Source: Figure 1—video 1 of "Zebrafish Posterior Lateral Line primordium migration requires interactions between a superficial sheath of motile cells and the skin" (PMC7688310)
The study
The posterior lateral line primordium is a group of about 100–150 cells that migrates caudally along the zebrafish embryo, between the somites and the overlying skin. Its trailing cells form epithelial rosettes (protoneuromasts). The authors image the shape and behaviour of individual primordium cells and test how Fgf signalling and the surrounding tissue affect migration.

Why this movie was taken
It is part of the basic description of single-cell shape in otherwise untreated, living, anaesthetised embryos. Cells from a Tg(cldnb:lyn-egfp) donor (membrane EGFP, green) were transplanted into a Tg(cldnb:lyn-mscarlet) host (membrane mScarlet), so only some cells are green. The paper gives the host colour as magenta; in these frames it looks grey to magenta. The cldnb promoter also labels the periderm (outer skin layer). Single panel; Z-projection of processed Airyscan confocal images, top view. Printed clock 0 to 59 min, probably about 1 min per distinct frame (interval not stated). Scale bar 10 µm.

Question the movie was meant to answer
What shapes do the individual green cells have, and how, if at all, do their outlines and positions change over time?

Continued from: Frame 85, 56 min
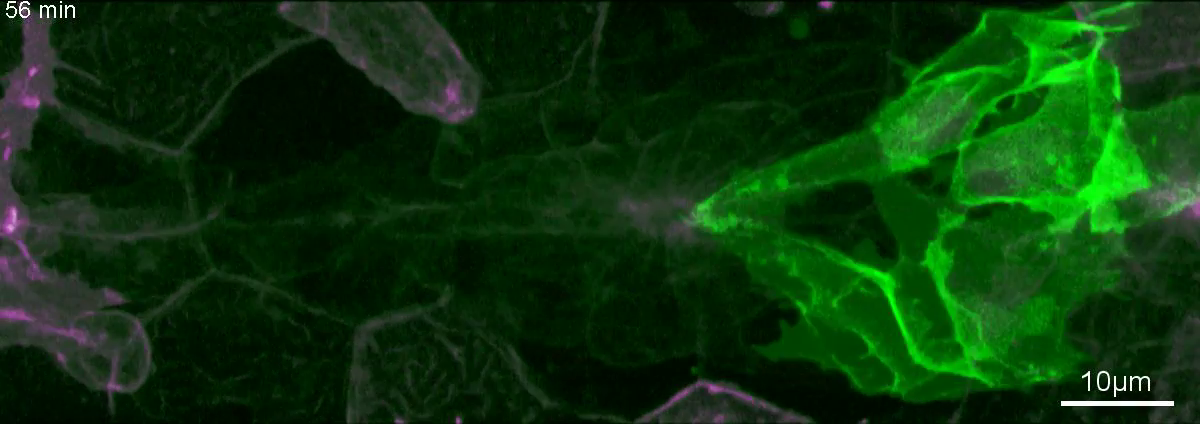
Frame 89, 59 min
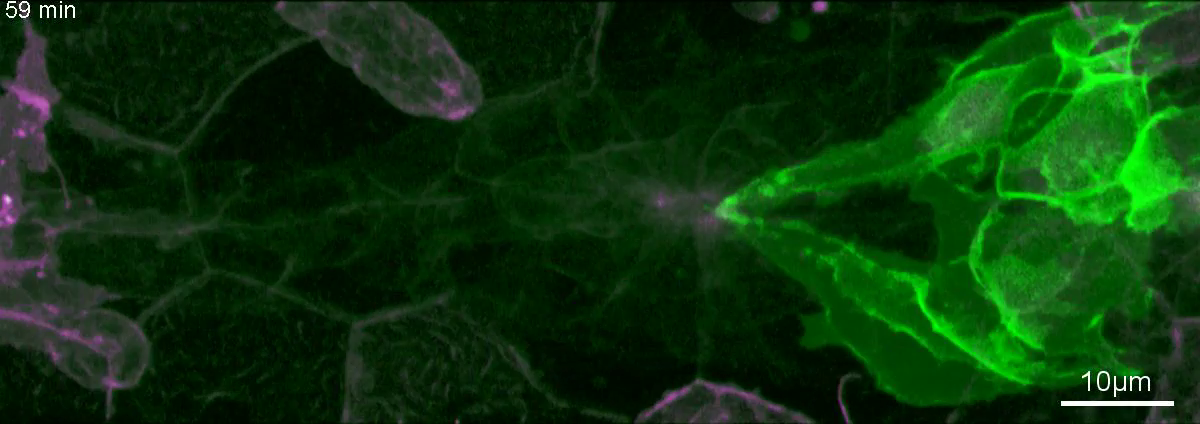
The primordium keeps crawling tailward as one unit, the trailing donor tip advancing about 2 µm in 3 min with the host focus still about 5 µm behind it, while donor cells resolve some contacts and loosen others. The donor–host focus is now at the limit of view, so its advance cannot be measured.

At the opposite flank, the lagging rear sheet holds until 57 min, then its edge jumps forward about 3 µm in a minute. That favours lingering attachment and release over renewed rearward spreading. A ragged rear border on this flank also draws into a smooth arc by 58–59.

The donor beside the central cell moves its rear border forward about 4 µm. The row of gaps along its neighbour becomes one smooth-rimmed lens by 57, but dim membrane fills it, so a thin sheet probably spreads beneath. This qualifies my earlier peeling account. A new dark gap, crossed by threads, opens behind this cell by 58. The central cell stays a compact, bright wedge.

Over the hour, individual donor cells repeatedly extend and withdraw sheets out of step while moving together; whether those sheets generate traction remains untested here.

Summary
The posterior lateral line primordium crawls as a cohesive epithelium between skin and somites; from other work, Cxcl12 guides it and Fgf signalling promotes rosettes (PMC13405218). The donor clone's rear tip advanced about 49 µm in 59 min (0.83 µm/min, near the 0.014 µm/s reported for wild type in PMC10820872). It was slower at first (about 0.6 µm/min to 10 min, about 1.0 between 22 and 49). Skin borders, probably periderm, barely moved. Until 49 min the tip and the donor–host focus stayed 39–41 µm apart, so the cells kept together despite constant reshaping. Host membrane follows 5–7 µm behind the tip, traceable from about 10 min, and host cells are seen behind it later, so the tip is not the primordium's rear end.

Donor cells extended and withdrew thin sheets out of step. The central cell alternated between ragged and smooth, polygonal states (smooth at 17–18, 27, 33–35 and 43–44 min, irregularly spaced). A lamella beside the focus stalled at 20–22 min, fanned out by 31 and reached far ahead by 44. Rear borders tightened into arcs, broke (49 min) and re-formed (52–56 min). Actin is unlabelled here, but the study's companion Lifeact movie shows actin ribs in similar front sheets; contraction remains a guess.

Host cells probably divided during migration: four round outlines became adjoining pairs at about 9, 12–13, 21–22 and 52–53 min.

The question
The movie answers this clearly for outlines and positions, partly for full cell shape. Donor cells are broad, irregular and flattened in projection, with ragged lamellae, fine spikes, narrow tails and, at times, smooth polygonal borders. Their outlines change within one to a few minutes, seen by comparing 0, 14, 31, 44 and 59 min. Sheets extend mainly forward and sideways, some backward, and neighbours are not synchronised. All donor cells move tailward, with modest changes in relative position. Projection merges depths, so apical–basal shape, the surface the sheets touch and some cell boundaries remain unresolved. The thin sheets resemble those in companion movies taken next to the skin, so at least some donors may be superficial cells, described elsewhere as lying between skin and deeper cells (PMC13405218). Whether sheets generate traction is not tested.

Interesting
1. The clone spans two moving membrane foci, one just behind its rear tip and one at its front. Both may be apical rosette centres, making the tip a junctional anchor rather than a detaching tail. In a companion movie, a single labelled superficial cell likewise holds a focus behind while its sheet spreads ahead. Moderately sure. Test: label ZO-1 or apical actin and view optical cross-sections.

2. One lamella extends beyond its apparent cell body among host cells, linked back to the focus (39–44 min). It may explore or pull on a surface while its cell stays anchored. Fairly sure of the link, unsure of function. Test: single-cell labelling in 3D with F-actin and adhesion reporters, then local Rac inhibition.

3. Host cells round to about 9–10 µm and apparently split within a minute or two, three of them beside bright membrane foci, without visibly halting the group. Fairly sure these are divisions, since rings gave lasting pairs; unsure whether rounding cells keep their rosette attachment. Test: add a chromatin marker with ZO-1 and follow daughters in 3D.

